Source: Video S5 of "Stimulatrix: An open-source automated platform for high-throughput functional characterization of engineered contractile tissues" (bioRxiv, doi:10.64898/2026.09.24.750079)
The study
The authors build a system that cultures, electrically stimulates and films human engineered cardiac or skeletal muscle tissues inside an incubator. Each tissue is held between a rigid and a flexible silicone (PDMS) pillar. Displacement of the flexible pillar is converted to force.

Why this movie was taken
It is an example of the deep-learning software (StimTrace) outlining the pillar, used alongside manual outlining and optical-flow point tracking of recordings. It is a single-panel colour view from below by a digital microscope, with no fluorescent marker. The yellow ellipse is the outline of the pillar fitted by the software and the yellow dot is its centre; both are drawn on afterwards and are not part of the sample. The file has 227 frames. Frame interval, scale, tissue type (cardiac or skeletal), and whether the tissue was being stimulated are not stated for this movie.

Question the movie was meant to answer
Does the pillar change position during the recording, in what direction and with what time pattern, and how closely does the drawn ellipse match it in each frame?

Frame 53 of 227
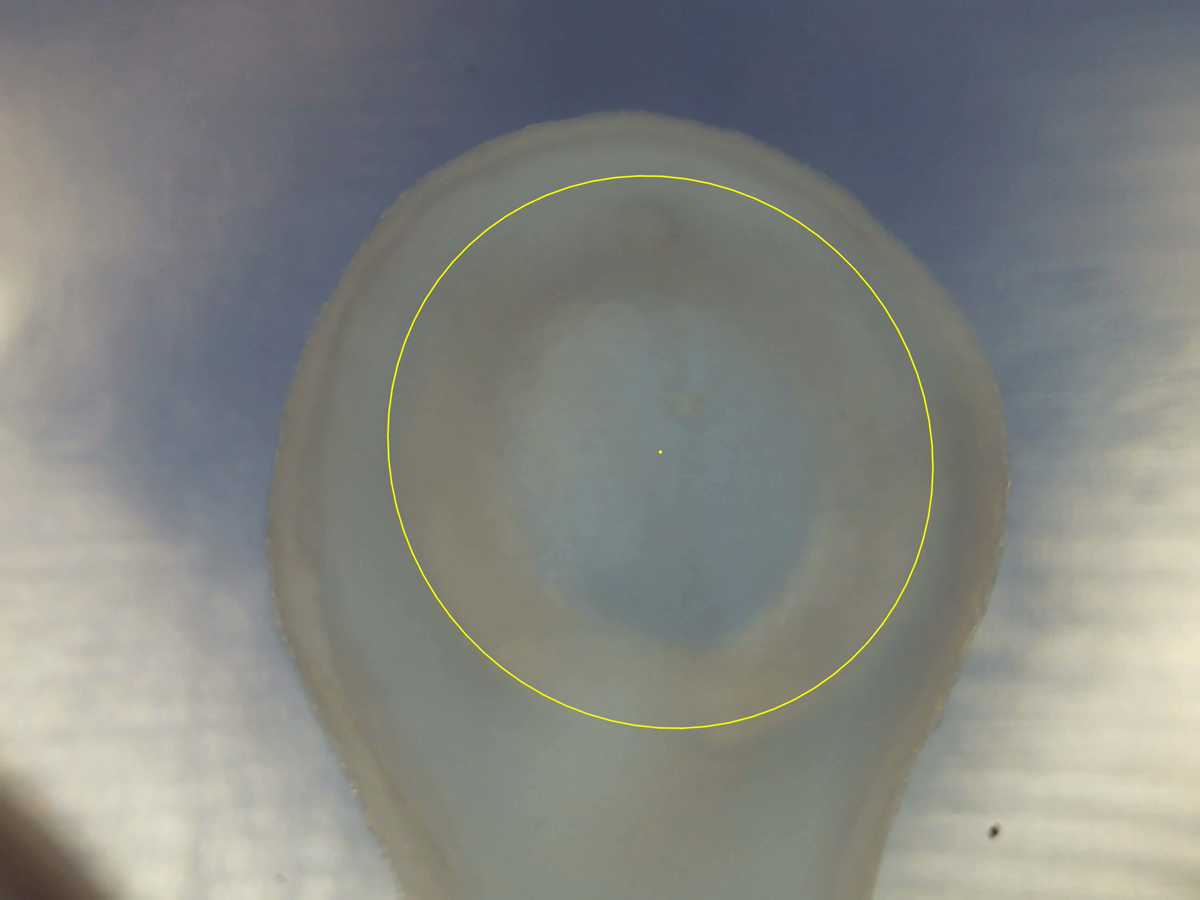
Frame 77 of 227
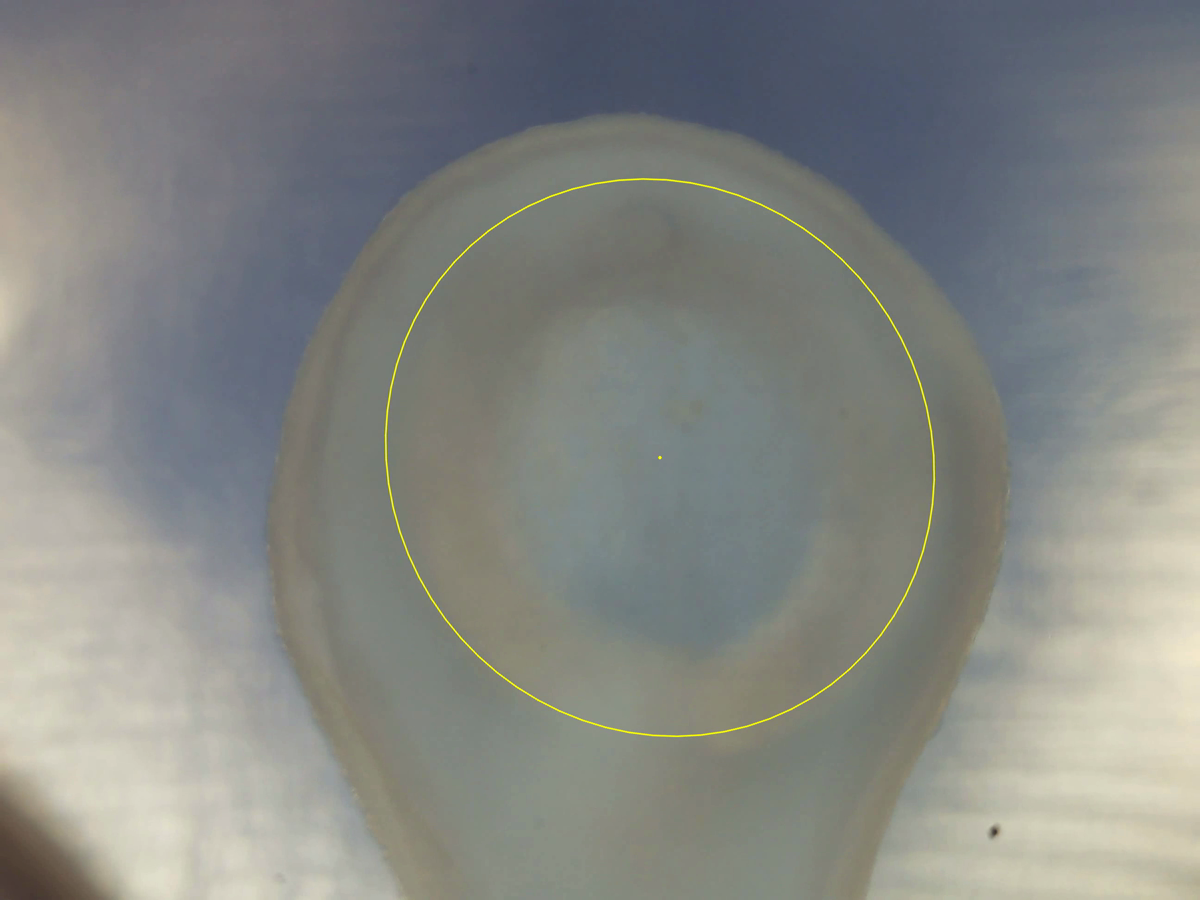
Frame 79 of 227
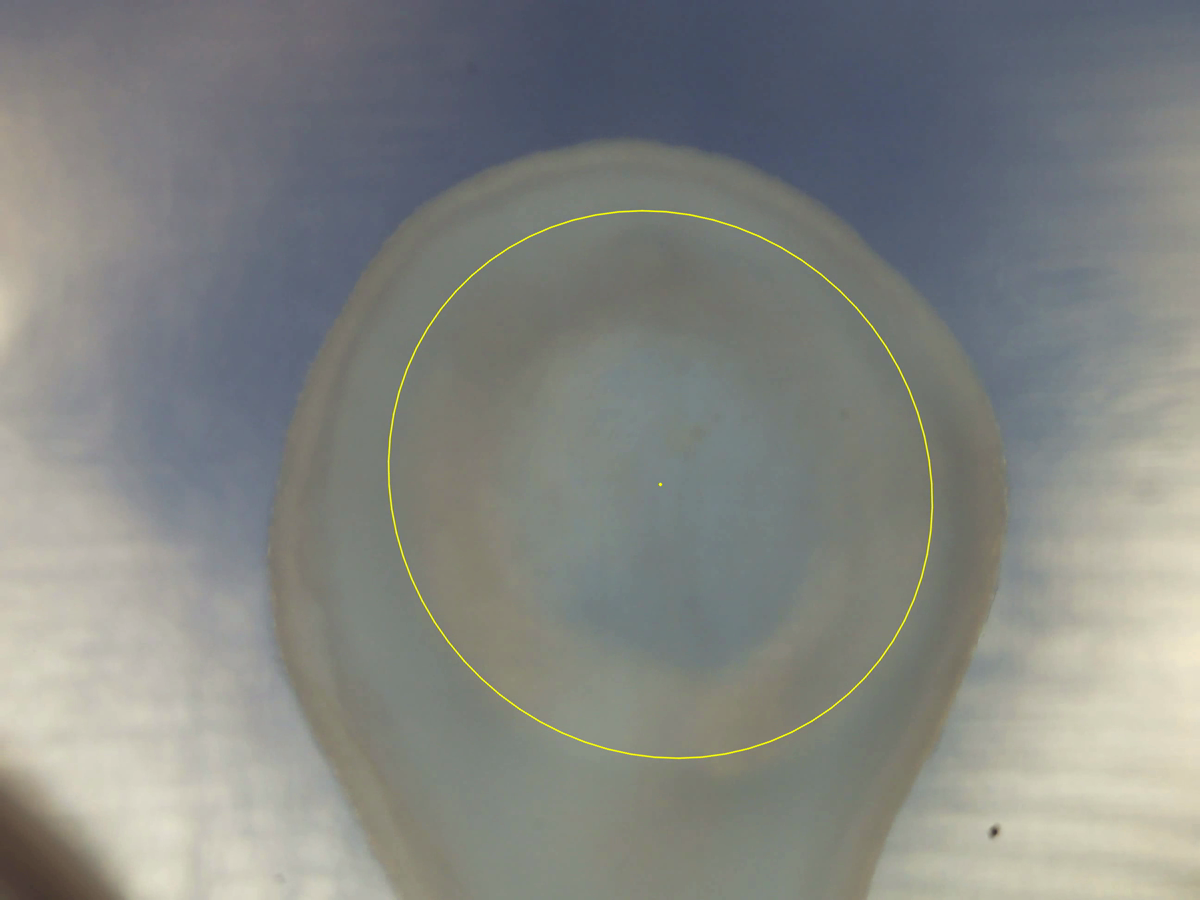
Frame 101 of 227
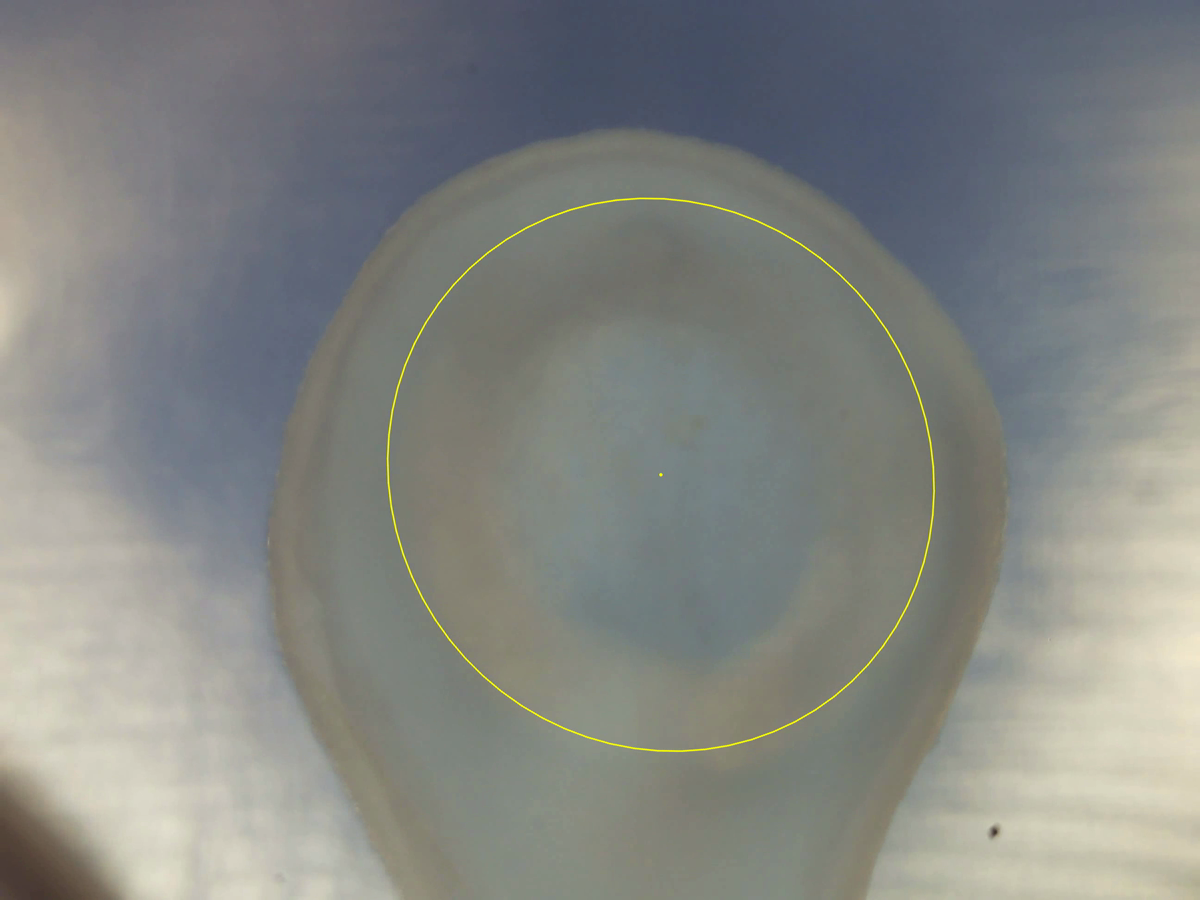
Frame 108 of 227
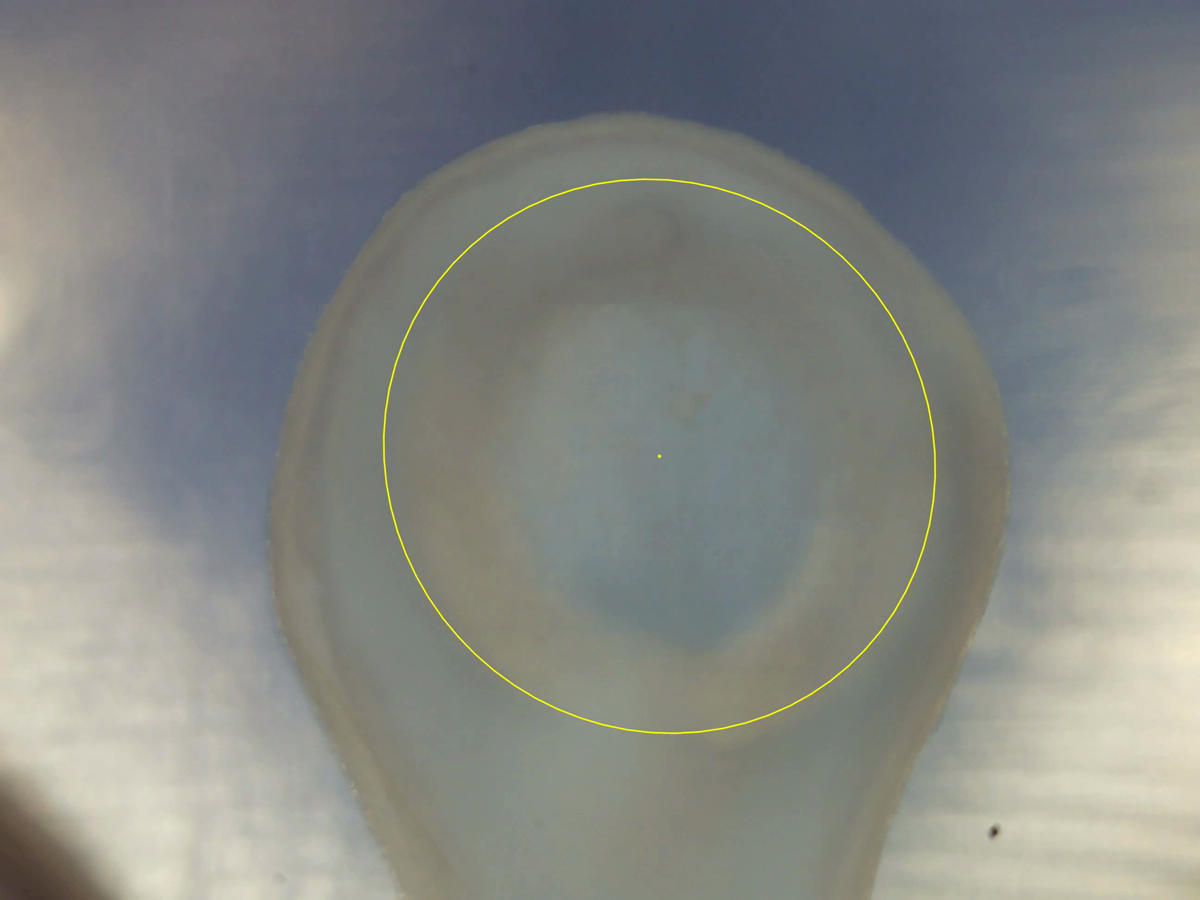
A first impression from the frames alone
Two long pauses of about 1.5–1.7 cycles break an otherwise steady rhythm. Frames: twitch onsets fall near 16, 39, 77, 100, 122, 145, 167, 190 and 225. Most are 22–23 frames apart, but two gaps last about 38 and 35 frames, during which pillar and cap rest. Established knowledge: a beat dropped from a fixed clock gives a pause of two full cycles. A shorter pause means the clock was reset or time is missing. Inference: if the tissue beats spontaneously, an impulse could have reset the pacemaker without driving the bulk muscle. A reset followed by one normal interval places such hidden impulses near frames 54 and 202. No movement is evident there, so activation would have to be local or uncoupled from force. Irregular stimulation and missing frames remain open.

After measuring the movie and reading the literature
Steady twitches interrupted by two incomplete-length pauses
A lab-grown muscle strip, probably heart tissue, twitches about every 23 frames but twice waits only 1.5 to 1.7 times as long; one other recording of the paper's three other readable ones does the same, which looks like ordinary irregular beating, with no sign of a hidden beat.

Three things could not be tested: whether frames were lost in the second pause, whether the tissue was stimulated, and whether any electrical activity occurred without movement. No cause is therefore established.

What is seen is clear. The pillar is pulled by nine twitches, the last cut off by the end of the file. Six of the eight intervals are 22-23 frames; the second and eighth are 37.7 and 35.0 frames, or 1.66 and 1.54 cycles. The drawn ellipse gives the same timing, and a fixed spot shows the camera was still. 

A fixed clock that drops one beat would give about 45 frames, and the two pauses differ from each other by more than ordinary jitter. So activation came late, stimulation was uneven, or time is missing. For part of the first pause, missing time can be checked: the camera's brightness was still climbing. Deleting four or eight frames from that climb produces clear steps; the real climb has none up to about frame 58.

The hidden-beat idea found no support. Neither pause contains a twitch of 10% of normal size in the windows tested; a 5% twitch could have been missed. The dip near frame 54 is the most extreme of 30 rest windows but points away from contraction, and similar dips follow other beats. Frames 54 and 202 were calculated from the pauses, so they are not independent evidence. A Wenckebach-type block predicts shortening intervals, which are not seen in the one complete group.

The paper's tutorial video gives the best comparison. Recording A has two long intervals of six, 1.57 and 1.74 cycles; B and C have none. That makes two of four recordings, this one included. S4 and S7 are this recording again. The software summarises A as 7 beats at 36.4 per minute, and the text read does not mention pauses.

The paper films cardiac tissues contracting spontaneously and says its skeletal tissues do not, so I infer uneven spontaneous cardiac beating, about 70% likely. Counting against it: regular recordings B and C, very even ordinary intervals that would also fit pacing, and an uncertain frame rate. Variable beating of stem-cell-derived cardiomyocytes is known; the nearest paper opened is PMC6773847. What remains new is only this example, and the reminder that one mean beat rate hides pauses. Timestamps and the stimulus log would decide the timing; voltage or calcium imaging would be needed for mechanism.

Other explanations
1. Reset by a concealed local impulse, about 8%. For: pauses are noncompensatory. Against: 0 of 2 pauses contain a detectable twitch (10% limit); frames 54 and 202 were back-calculated from the pauses. Needs voltage or calcium imaging, not available.
2. Exit block with a progressively delayed, faster hidden clock, about 7%. For: gives pauses under two cycles. Against: the five intervals before pause 2 (22.7, 22.8, 22.0, 23.1, 22.6) do not shorten progressively; only one full group exists.
3. Lost frames plus a dropped or hidden beat, about 7%. For: no timestamps; 227 frames are 11.3 s at the 20 fps header, while Fig S6 describes 10 s traces, so the nominal rate is uncertain; about 8-10 lost frames would make both gaps two cycles; pause 2 and frames 64-77 are untested. Against: losses of 4 or more frames excluded to about frame 58; frames 58-70 show no partial rise; no shortened interval; B and C regular with the same file format.
4. Uneven electrical stimulation, about 8%. For: very even ordinary intervals; if the file lasts 10 s the rhythm is close to 1 Hz. Against: nominal 20 fps gives about 0.88 Hz; plotted pacing is regular. Needs the stimulus log.

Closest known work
PMC6773847 (opened, passages), nearest: beat rate variability in spontaneously beating hESC and hiPSC cardiomyocytes on electrode arrays. Same: spontaneous interval variation. Differs: electrical recording, mostly ellipsoid Poincare plots, no discrete 1.5-1.7-cycle pauses in the passages read, not a pillar tissue.
PMC8178324 (opened, passages): video-measured interbeat fluctuation in mouse and hES cardiomyocyte clusters. Same: motion readout. Differs: no isolated pauses in the passages read.
PMC12905712 (opened, passages): human sinoatrial Wenckebach; noncompensatory pauses, but with progressive shortening, absent here.
PMC6403385, PMC4735644 (not opened; seen).
Left as new: only a pillar-tissue example of uneven beating, with two pauses per recording in 2 of 4 recordings.

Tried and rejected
First edge tracker locked onto the drawn ellipse at peak contraction; replaced by correlation tracking. Light-flicker phase as a clock through pause 2: phase wandered without a pause, so no use. First digitisation of A missed its last beat and added false peaks; repeated correctly. In C one false peak at the figure legend (pixel 986) splits one interval; its neighbours 953 and 1003 are 50 px apart, an ordinary interval, but the step before it (905 to 953) and all others are also ordinary. In B the last pixel (1144) is the cut end of the trace, not a peak. My first report's limit of 5-7% for hidden twitches was too strict: the injection control supports 10%. S4 and S7 rejected as replicates.

